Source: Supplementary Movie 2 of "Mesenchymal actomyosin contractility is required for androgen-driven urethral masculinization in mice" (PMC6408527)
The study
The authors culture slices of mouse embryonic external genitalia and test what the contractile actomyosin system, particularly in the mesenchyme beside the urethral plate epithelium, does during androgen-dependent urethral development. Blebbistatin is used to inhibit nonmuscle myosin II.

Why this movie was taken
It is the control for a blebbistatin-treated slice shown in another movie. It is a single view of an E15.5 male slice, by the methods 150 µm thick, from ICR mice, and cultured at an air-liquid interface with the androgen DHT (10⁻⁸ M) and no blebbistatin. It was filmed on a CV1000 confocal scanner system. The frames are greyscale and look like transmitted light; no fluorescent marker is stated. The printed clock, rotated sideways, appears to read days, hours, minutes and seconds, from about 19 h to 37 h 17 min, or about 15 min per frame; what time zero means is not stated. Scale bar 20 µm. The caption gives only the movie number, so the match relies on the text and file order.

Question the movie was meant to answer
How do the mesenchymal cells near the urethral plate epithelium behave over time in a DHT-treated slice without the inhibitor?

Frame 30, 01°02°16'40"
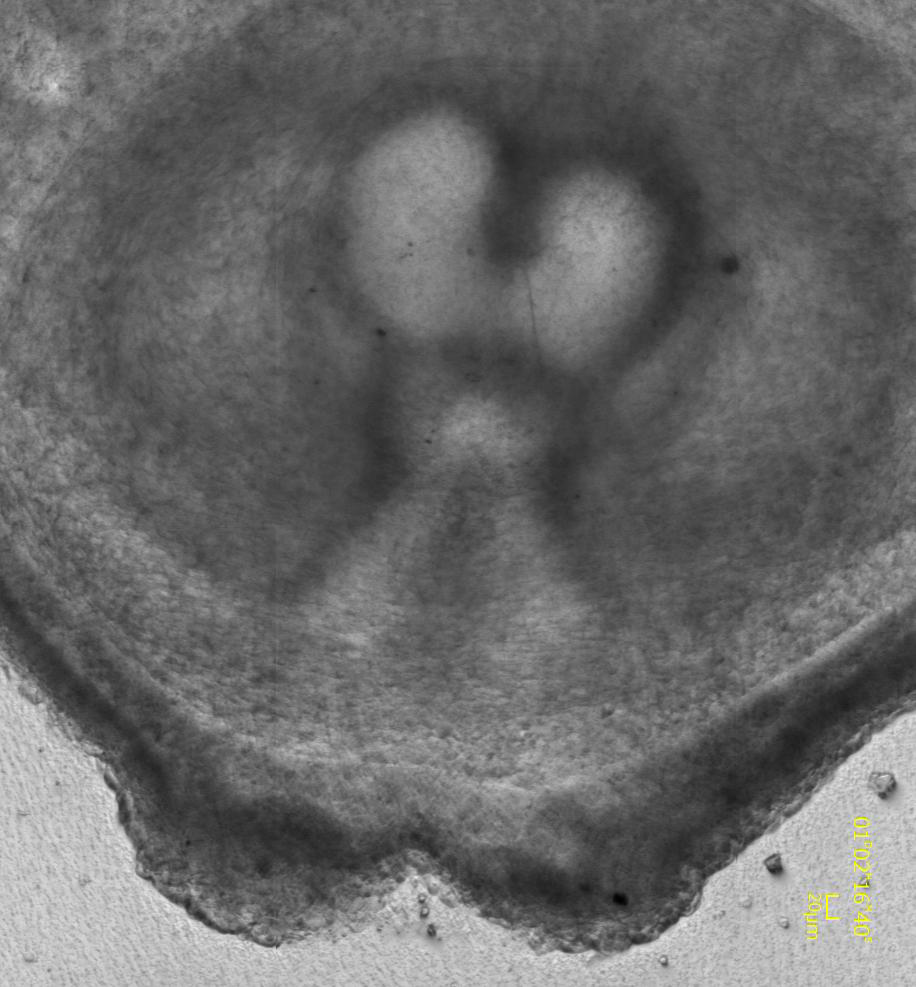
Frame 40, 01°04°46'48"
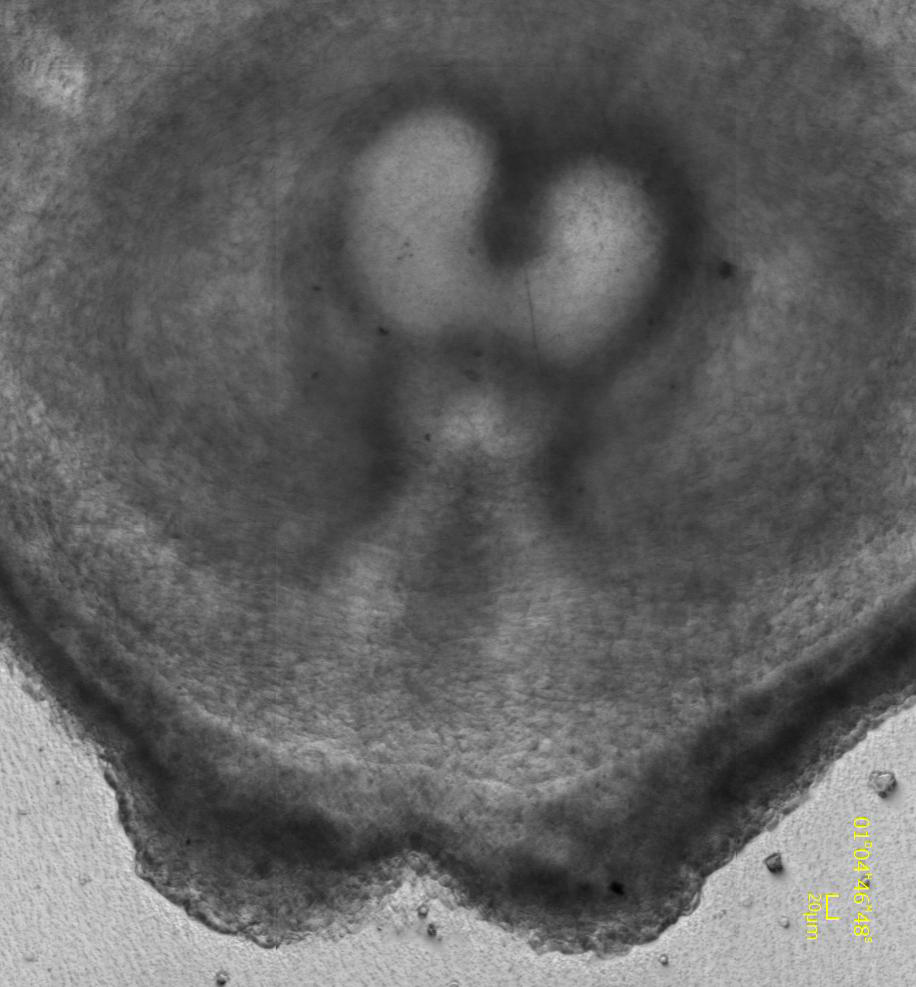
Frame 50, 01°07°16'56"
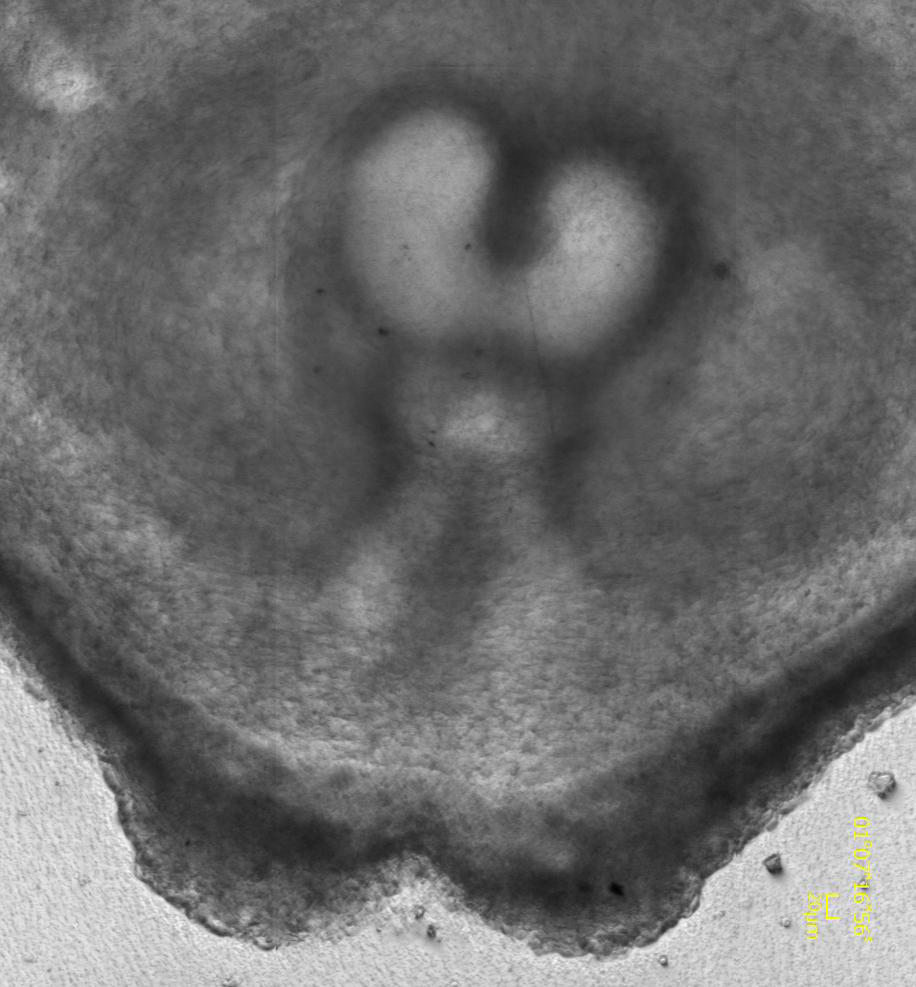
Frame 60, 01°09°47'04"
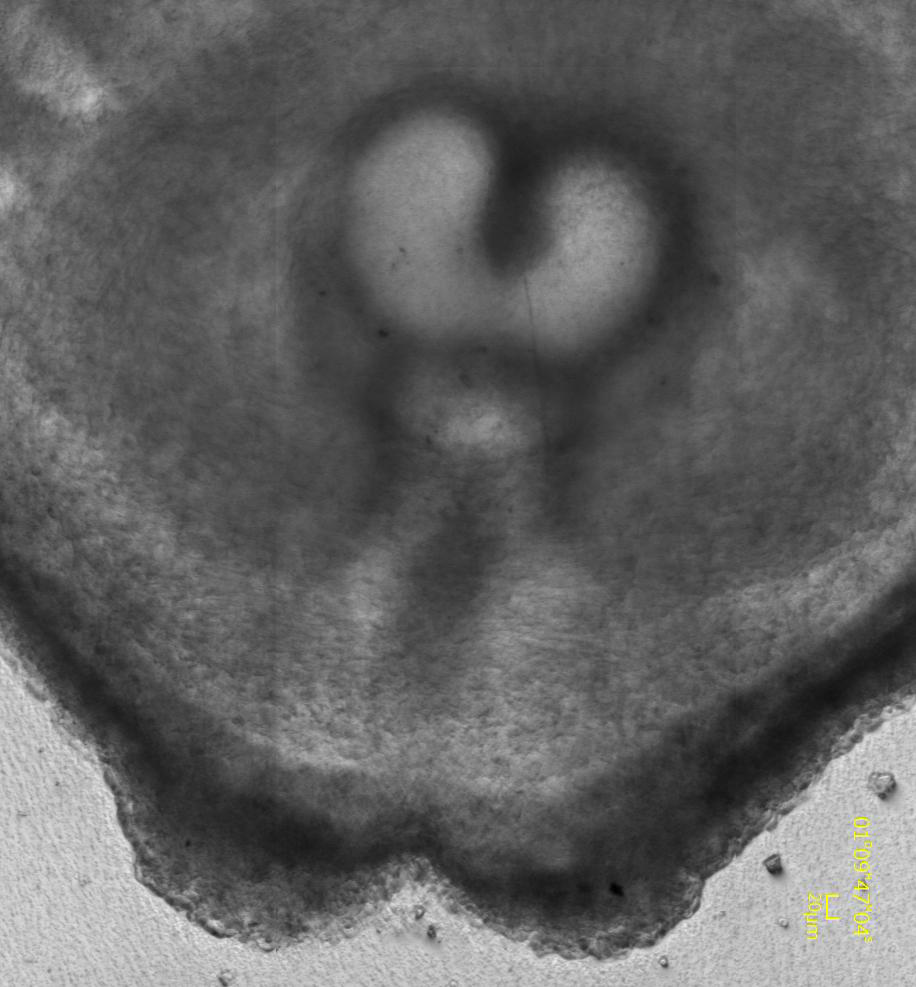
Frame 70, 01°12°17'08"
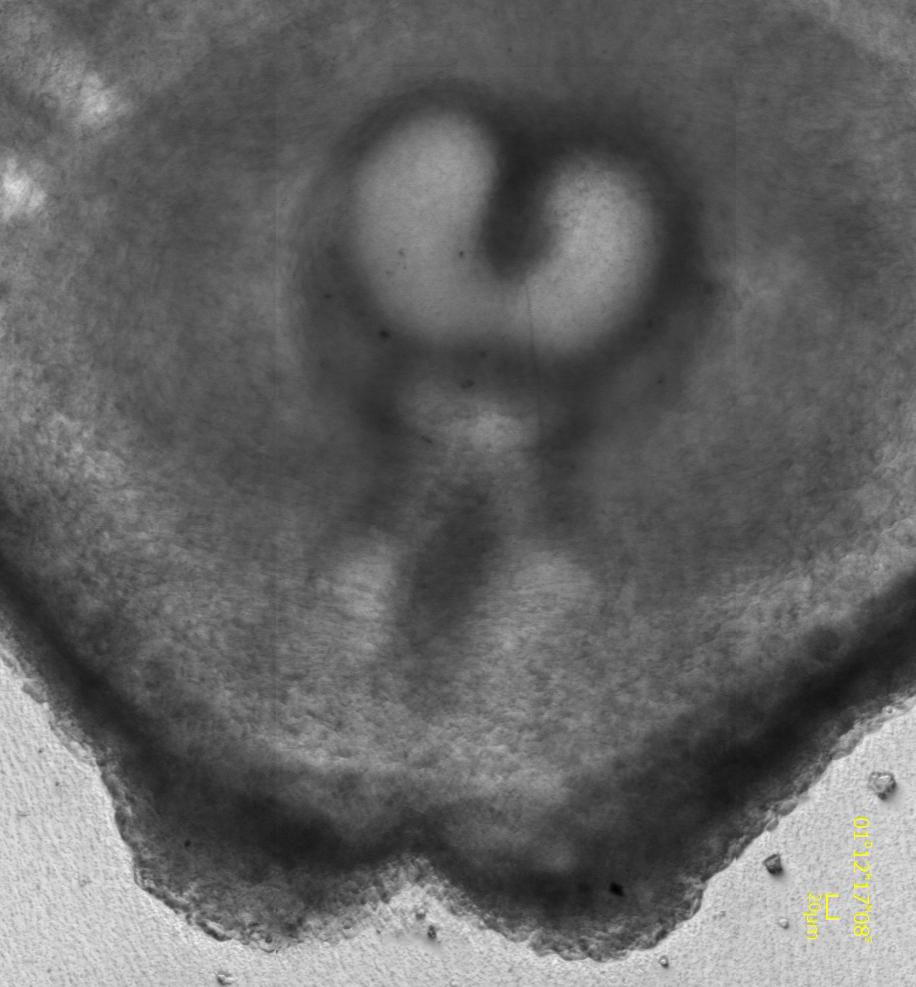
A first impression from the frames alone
The probable urethral remnant changes from a peaked cap to a wider transverse bar as the core reaches it. Seen: the patch starts as a small peaked spot at the wedge apex, continuous with the pale wedge. By about frames 60-70 it is broader from side to side, flatter, and set off from the flank patches by darker tissue. Inference: if it is urethral epithelium, the core pushing deep may flatten it or help detach it from the ventral tissue, linking mesenchymal convergence to a change in urethral shape. The notes describe its separation but not this reshaping. Blur, thickening tissue or weakening of the wedge could also change its outline.

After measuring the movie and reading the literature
Bright urethral patch separates; flattening not shown
In one cultured slice of male mouse genital tissue, a bright spot where the urethra should be separates from the tissue below and looks broader, but it does not become flatter, and the dark core below it is not seen to reach it.

In male mouse development the urethral plate is removed ventrally, mesenchyme meets beneath it, and the dorsal remainder becomes a tube. The first reader proposed that in this DHT-treated slice the bright patch, probably that remainder, changes from a peak into a wide flat bar as a dark midline core reaches it. Two tests that this needs, an epithelial marker and ablation of the core, cannot be run here; all counts are one slice.

Separation is real (1 of 1 slice). The patch becomes brighter than the tissue just beneath it (ratio 1.40 to 1.68). Its left link darkens clearly and its right link less so, with no change at one level.

Widening is uncertain. Half-maximum width rises from about 69 to 89 pixels, and the 65% contour also widens. But the 50% contour does not, and a local baseline shows no trend in the stated frames. Matched blur does not produce the rise. The light spread of the whole neck is unchanged, but a control with synthetic stretches showed that this measure misses a 30% widening of the bright spot alone, which would give about the observed half-maximum width. Texture is slightly compressed, not stretched, while the same tracker finds strong convergence in the wedge; the texture may lie at another depth. Fading of a brilliant spot into a pale neck is the simpler account, but modest rounding remains open.

Flattening is not seen. The patch grows taller from frame 1, and its width/height ratio is 1.62 at frame 31 and 1.63 at frame 73.

The proposed cause is not supported. The core strengthens well below the patch; contrast next to the patch stays low to the end. In the one independent DHT movie, Movie 1, the epithelium has rounded by frame 71, whereas the midline streak is within noise until about frame 131. In one blebbistatin slice, Movie 3, a narrow slit persists, which fits the paper but does not separate core from general convergence. Force acting at a distance is untested.

The source paper already describes curvature, loss of the midline plate and tube formation, and proposes that mesenchymal condensation exerts force on the epithelium. Its DHT slices in Fig. 6 still have an open plate and do not decide the matter. A later slice study starts from a urethra joined to the skin and sees medial migration.

I conclude that the known separation is visible, flattening by the core is unlikely (about 5%), and a slight widening independent of the core is possible but unproven. An E-cadherin z-stack would settle it.

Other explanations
1. Real modest widening or rounding of the remnant without the core (about 35%). For: FWHM rise, a check control, late rim, strong rounding in Movie 1 (1 of 1). Against: texture strain -0.10, contour and local-baseline widths flat.
2. The core arrives and flattens the patch (about 5%). For: core contrast and FWHM both rise over the movie. Against: contrast near the patch never rises, height does not fall, in Movie 1 rounding precedes the streak. A force transmitted at a distance by converging mesenchyme is not tested.
3. Blur, focus or thickening alone (about 5%). For: loss of 41-47% of fine texture. Against: matched blur leaves width unchanged; a long scattering halo is not fully modelled.
The patch being an optical highlight in mesenchyme, not epithelium, is a separate identity question and cannot be decided.

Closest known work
Nearest: PMC6408527 (source, opened): same plate-to-tube change and the same proposed link from condensation to epithelial shape. Left as new: only an unproven change in outline of the patch in one movie. PMC11623300 (opened by passages): E15.5 150 µm slices where a urethra joined to the skin is followed with medial migration; adds an Nr5a1 label; patch shape not measured in the passages read. PMC11899664 (opened by passages): fixed sections, tubular urethra proximally by E16.5. PMC6763423: search result only. PMC11180704: could not be opened.

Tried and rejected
Dense optical flow returned nothing; replaced by block tracking with the wedge as positive control. The second moment was first taken as evidence of unchanged patch shape; a check showed it is blind to spot-only stretch, so that claim is withdrawn. Contour widths depend on threshold: flat at 50%, but 47 to 69 px at 65%, which speaks for widening of the bright centre. Movie 3's slit segmentation is noisy (minor axis 27 to 37 px) and only the slit's persistence is used. Movie 1's last drop in aspect ratio partly reflects the outline splitting from a paler dorsal part. Whole-field registration was unreliable and unused. An earlier figure for the right link (y=550) was misread and is corrected.

